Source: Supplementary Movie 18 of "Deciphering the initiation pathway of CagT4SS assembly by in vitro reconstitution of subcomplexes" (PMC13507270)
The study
The authors purify recombinant CagX, CagY and CagM, proteins of the Helicobacter pylori Cag type IV secretion system (strain G27 genes, expressed in E. coli), mix them in vitro and image single complexes with several methods, including high-speed atomic force microscopy (HS-AFM). There are no cells in the movie.

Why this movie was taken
It is one of the controls in which the supporting surface is changed. CagX and a CagY fragment (PRC-OMCC) were pre-mixed 1:1 and immobilized on mica treated with APTES (3-aminopropyltriethoxysilane) instead of bare mica; wild-type CagM was then added. The on-screen label reads "Addition of CagM to CagXY rings on APTES/mica". Single panel, no fluorescence: colour reports height, from dark (low) to white (high), in nm on the bar at right; the range of the bar differs between frames (top 16.6 nm in the first, 14.3 nm in the last). Scale bar 100 nm. The printed clock runs from 0 to 126 s. The scanning mode, frame interval and exact moment of CagM addition are not known to us.

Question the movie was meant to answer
What, if anything, happens to the immobilized CagX-CagY complexes and the surrounding surface after CagM is added on this substrate?

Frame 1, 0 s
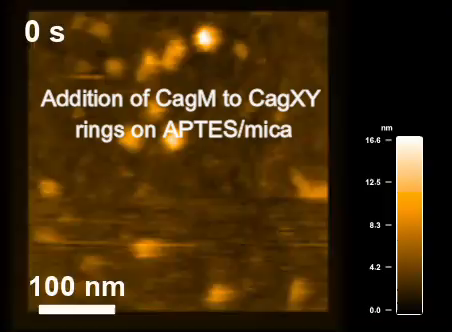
CagX and CagY are structural proteins of the Cag type IV secretion system, the envelope-spanning machine through which *H. pylori* delivers the oncoprotein CagA into gastric cells. In the bacterium, both contribute to the ring-shaped outer-membrane core complex and the periplasmic ring beneath it, while CagM, which has no counterpart in simpler type IV systems, is needed for an organized outer-membrane cap but not for the periplasmic ring [PMC11024343]. Here there is no membrane and no Cag3 or CagT, so anything that forms must come from these three proteins and the surface. Bare mica is negatively charged, whereas APTES presents positive amines. The swap therefore asks whether CagM's effect on CagX-CagY belongs to the proteins or depends on how the support holds them.

At the start, the CagX-CagY complexes sit as about a dozen scattered particles, some touching, roughly 25-40 nm wide including tip broadening. Most rise perhaps 4-8 nm above their surroundings; two are much taller, about 11-14 nm, probably stacks or aggregates. None shows a clear central hole, whereas in the paper's companion movie on bare mica, scanned at finer scale, many CagX-CagY particles do, so the "rings" of the label cannot be confirmed here. The low, mottled ground between them could be APTES roughness or small adsorbed protein. One particle ends abruptly along a scan line, which suggests weak attachment or a tip disturbance. Whether CagM has already arrived is unknown.

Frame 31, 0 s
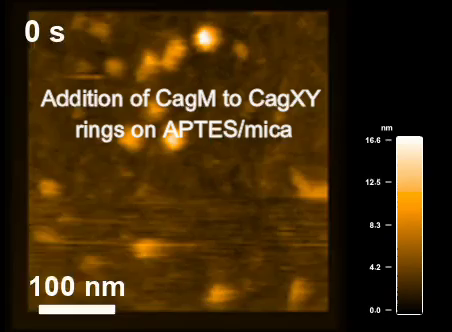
The CagX-CagY complexes show no change, and no time has passed for them: the clock still reads 0 s. Every particle keeps its position, outline and height, and even the abrupt cut through the weakly held particle and the streaks along the scan lines are repeated exactly. Independent scans of proteins in liquid would not reproduce such chance disturbances, so this is almost certainly one scan held on screen.

The stillness therefore says nothing yet about how firmly APTES holds the complexes or whether CagM binds them. The ground between them looks slightly crisper, but that comes from video compression and is not protein arriving. This scan is the baseline. CagM's effect would have to appear in later scans as complexes that grow, shrink, break up or leave, or as new material settling on the amine surface between them.

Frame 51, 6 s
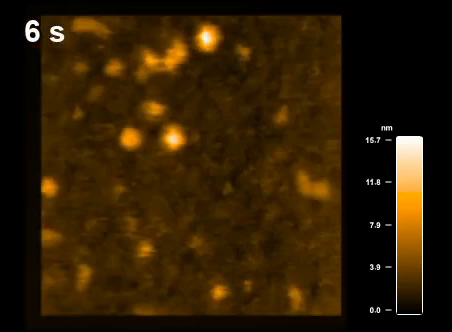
The CagX-CagY complexes stay where the amine surface holds them through the first 6 s, with no clear sign yet of CagM acting on them. The tall particle, the touching pair and the group of three keep their places relative to one another, so most complexes are bound firmly enough to survive repeated scanning. The imaged window has shifted by roughly 15-20 nm, which is drift, not protein movement.

The particle that ended abruptly is now whole and bent, so the cut came more likely from a tip disturbance than from weak attachment. The streaks across the lower half have also gone; fluid disturbance from adding CagM could have caused them, but that is a guess. Complexes there look more compact, probably because they are now traced cleanly.

A few faint specks between complexes could be adsorbed protein or surface roughness. No new layer covers the ground. CagM may be absent, too sparse, or bound without visibly changing the complexes.

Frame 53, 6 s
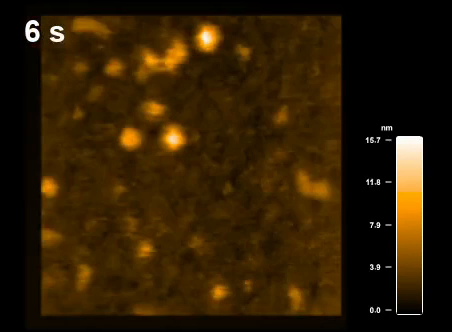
The CagX-CagY complexes have had no further time to respond to CagM: the clock still reads 6 s, and every complex, faint speck and patch of ground repeats in place with the same height scale. This is almost certainly the same scan held on screen, so it is no second test of how firmly the amines hold the complexes, and the specks' persistence does not show that they are bound protein. The slight softening of the ground is video compression.

The held scan does show how mixed the starting population is. Most distinct complexes stand about 4-8 nm above the ground, but the tallest particle and one member of the group of three rise roughly 10 nm or more. These could be different assembly states, orientations or small stacks. CagM's effect therefore has to be judged complex by complex in later scans, because a tall particle alone is not evidence of CagM binding.

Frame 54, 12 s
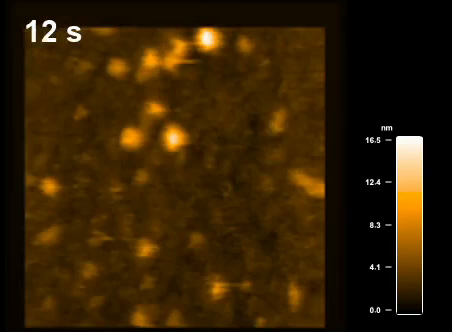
The amine surface still holds the main CagX-CagY complexes at 12 s, with no clear response to CagM. The tall particle, the group of three and the isolated complexes below keep their relative places and roughly their heights, allowing for a height scale about 5% wider. The window has drifted again, so the complexes along its lower edge were uncovered rather than newly bound.

The softer particles are less constant: the bent one is now a straighter diagonal, though partly outside the window, and the link between the touching pair has thinned. Flexible or loosely held protein could do this, but so could uneven tip tracking. The thin line joining a lower complex to a nearby speck runs along the scan direction, as does the streak beside the pair, so neither is good evidence of a filament.

Some faint specks persist while others appear or fade, with no clear net gain. They could be mobile CagM, shed CagX or CagY, or scan noise.

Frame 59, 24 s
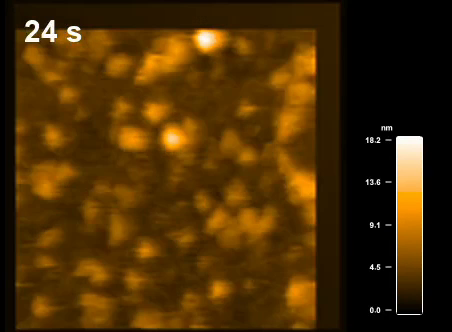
Protein is now accumulating on the amine surface, the first clear response after CagM's addition. By 18 s, low patches have appeared on previously bare ground, including a round particle beside the group of three. By 24 s they are far more numerous, many have merged into clusters, and a nearly continuous ridge has formed where only two elongated particles lay near one edge. Most new material stands roughly 3-5 nm above the ground.

The tallest particle and the group of three keep their places and remain distinct, so the amines still hold them while material gathers around them. The touching pair has broadened into one mass, suggesting deposition against it. Drift cannot explain gains between fixed complexes.

The newcomer is probably CagM, alone or with loose CagX or CagY, but height cannot identify it. Since much of it lands away from visible complexes, direct adsorption to APTES could explain it without specific CagX-CagY recruitment. The round particle has already been replaced by two smaller ones, suggesting that some deposits remain mobile.

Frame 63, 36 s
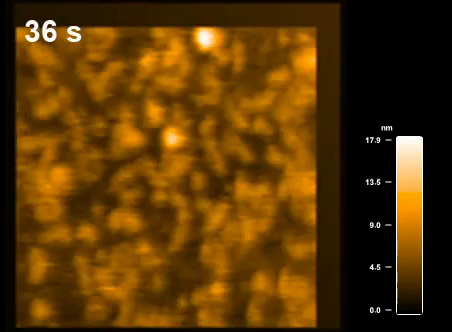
Protein, probably mostly CagM, now spreads from scattered clusters into a patchy layer over most of the amine surface. By 30 s short curved strands cross formerly open ground, and by 36 s they have thickened and joined, leaving irregular gaps. The small change in height scale cannot explain this. The layer still stands only about 3-5 nm above the gaps, so it grows mainly sideways, without obvious stacking. So much material suggests a supply from solution rather than rearranged CagX-CagY alone.

The tallest complex and the group of three stay put, though the group's two lower members stand out less as their surroundings fill. The layer keeps rearranging: one cluster lengthens, then gives way to smaller lumps, and the edge ridge loses its continuity. Weakly held protein could do this, perhaps helped by the tip. A few patches look ring-like, but gaps between neighbouring strands could produce that shape. Growth across the whole surface still favours general adsorption to APTES over recruitment by CagX-CagY.

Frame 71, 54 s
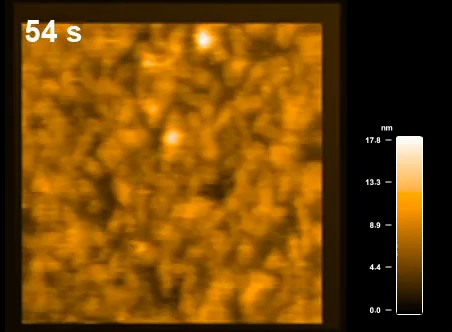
The protein layer, still probably mostly CagM, closes over the amine surface and is nearly continuous by 54 s. Patches thicken and join by 42 s, and winding strands divide the remaining ground at 48 s. Six seconds later most gaps have filled or become too narrow for the tip to trace, leaving small pits. The layer still stands roughly 4-5 nm above the deepest pits, so this is mainly lateral filling, and coverage could be somewhat overestimated.

The tallest complex and the tallest of the group of three hold their places but protrude 1-2 nm less from the raised surroundings. The shortest of the three stays distinct, 5-6 nm above the layer, while the middle one, which began taller, is nearly lost; burial alone should have hidden the shorter one first. An isolated complex beside the touching pair, still raised at 36 s, is gone at 42 and 48 s, when a gap lies at its site. Burial cannot explain that: it detached, flattened or was pushed aside by the tip or by arriving protein.

Ring-like loops do not persist between scans, favouring chance gaps between strands over assembled rings. Filling everywhere further supports general adsorption to APTES, though CagM-CagM contacts could help.

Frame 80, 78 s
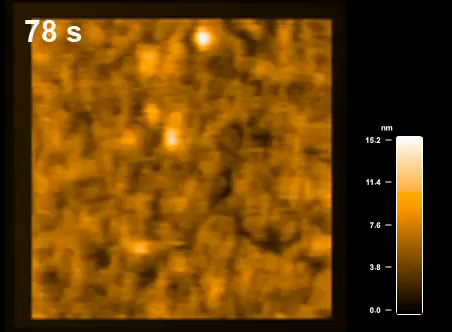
The protein layer, probably mostly CagM, is reaching saturation: it now rearranges and packs more than it spreads. At 60 s a mesh of winding strands again stands out, so part of the apparent closure at 54 s was probably narrow gaps that were poorly traced. By 78 s most of that mesh has merged into flatter, plate-like patches with narrow grooves between them. One elongated gap persists throughout but narrows, while smaller pits open and close, so the protein still shifts locally or is nudged by the tip.

No second layer builds up, and away from the complexes the surface roughness falls by about a quarter, from 1.4 to 1.05 nm. Adsorption that stops once the amines are occupied would explain this, although a blunting tip would also smooth the picture.

The tallest CagX-CagY complex and the tallest of the group of three stay anchored. The shortest of that group remains distinct in its old place, about 5 nm above the layer; the middle one is fainter, at 3-4 nm. One original complex lower in the field also stands out again at 72 and 78 s, 4-5 nm above the layer, so protein is still held at that site. No rings or new growth centred on these complexes appear.

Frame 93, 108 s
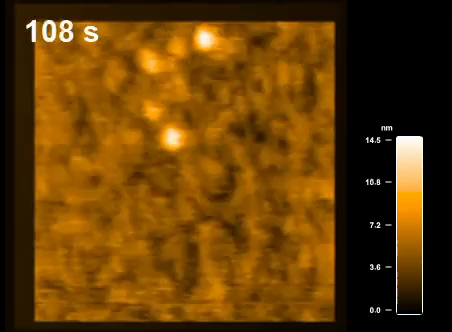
The protein layer, probably mostly CagM, smooths a little further and then reaches a plateau: roughness away from the complexes falls from about 1.05 nm at 78 s to 0.9 nm by 96 s and then barely changes, with no second layer. Tighter packing would do this, as would a blunter tip. The elongated gap shallows from nearly 4 nm below the layer at 78 s to about 2.5 nm by 102 s, and a curved groove lies there at 108 s, so the protein still shifts locally, is pushed by the tip, or is traced unevenly.

A particle nearly 7 nm above the layer appears near the edge of the field in the 90 s scan alone and is gone by 96 s. Loosely held material that landed and left, or was swept along by the tip, fits this better than assembly.

The tallest CagX-CagY complex and two of the group of three stay anchored, with the third only 2-3 nm above the layer. The two tallest keep roughly the 20-25 nm half-height width they had at the start, apart from some sideways smearing, so no collar of protein is visibly growing around them. The lower complex that stood out at 78 s sinks from about 5 to 2-3 nm at 84 s and is lost in the layer by 90 s; burial, flattening and loss cannot be told apart. No rings form and no growth spreads from the complexes, consistent with amine sites filling independently of CagX-CagY.

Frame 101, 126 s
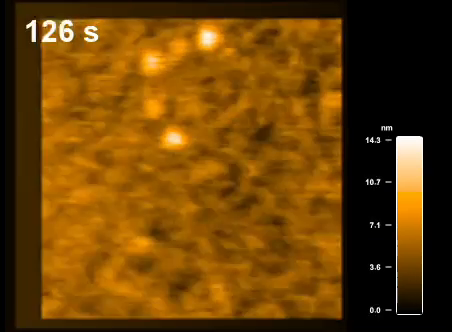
The protein layer, probably mostly CagM, holds its plateau to the end of the movie, with roughness steady near 0.85 nm and no second layer. One pit near the tall complexes persists at about 2 nm deep, while a lower pit, clear from 114 to 120 s, partly fills by 126 s. A small mound already present at 108 s stands out at 114 s, about 3 nm above the layer, and then sinks back, so it is local rearrangement or uneven tracing rather than a new arrival. Scan-line streaks blur fine detail in these last scans.

The tall CagX-CagY complexes and their fainter neighbours keep their places, so the amines still anchor them. The lower complex site lost in the layer is faintly raised again from 114 s, which favours material retained there and partly buried. Short links beside one complex follow the scan direction and are poor evidence of a bridge.

Over 126 s, then, the surface filled while visible complexes neither spread nor seeded rings. This favours general adsorption to APTES. In the paper's companion movies, CagM alone also covers APTES-mica, passing through filaments to a dense layer, whereas on bare mica CagM makes many CagX-CagY particles visibly wider within about 50 s. CagM bound to CagX-CagY could still be hidden in the layer here.

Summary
CagX, CagY and CagM are structural parts of the *H. pylori* Cag secretion system. Here, purified CagX-CagY complexes rest on amine-coated mica, with no membrane and no Cag3 or CagT. From 0 to 12 s most complexes stay put as scattered particles on largely open ground, and no ring holes are resolved. By 18 s protein, probably mostly CagM, starts settling between them. It covers about a quarter of the ground by 24 s, joins through curved strands over more than half by 36 s, and is nearly continuous by about 54 s, although that scan overstated the closure. The two tallest complexes end up protruding 3-4 nm less than at the start, which suggests one layer of about that thickness. The layer smooths until about 96 s, then only rearranges locally to 126 s, without a second layer. The tallest complexes stay anchored, several lower ones become faint, and one isolated complex gives way to a gap at 42-48 s.

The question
The movie answers this partly. For the surface the answer is clear: protein fills the ground between complexes to about one layer. At 24 s it is no denser next to visible complexes than far from them, which favours general adsorption to APTES over recruitment by CagX-CagY. Companion movies agree. CagM alone also covers APTES-mica through filaments to a dense layer, though over many minutes (Supplementary Movie 4), so no CagX-CagY is needed. On bare mica CagM instead widens many CagX-CagY particles from roughly 20-25 to 30-35 nm within about 50 s (Supplementary Movie 11), which the paper describes as outer ring formation. Nothing like that is visible here, so the support probably matters, either by capturing CagM or by how it holds the complexes. For the complexes the answer stays incomplete: this scan resolves no rings, and CagM bound to them could be hidden in the layer. The deposit's identity is inferred, and concentrations in the three movies are not known to us.

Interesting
1. Two members of the group of three diverge. The middle one began taller, about 7.5 nm against 6.5 nm, yet after 84 s it stands only 2-3 nm above the layer while the shorter one keeps 4-5 nm. Simple burial should do the opposite, so the middle one may have flattened or lost protein, or the shorter one gained some. Its site stays slightly raised, so it probably did not leave entirely. Confidence is moderate for the pattern, low for the cause. Washing or gently scraping off the layer and rescanning would test it.

2. One member of the touching pair gains on a tall reference complex: it starts nearly 4 nm lower and ends about 1 nm lower. CagM could have bound there, but reorientation, stacking or tip effects fit too. Confidence is low. Labelled CagM with correlated fluorescence, or height tracking on a passivated surface, would help.

3. Strands and a mesh precede the packed layer. Filaments also form with CagM alone on APTES (Supplementary Movie 4), and winding strands appear when CagM meets CagX on bare mica (Supplementary Movie 17), so the strands probably reflect CagM self-association rather than amine patterning. Confidence is moderate. CagM at several concentrations and salt levels, plus solution mass photometry, could separate self-association from charge-driven adsorption.

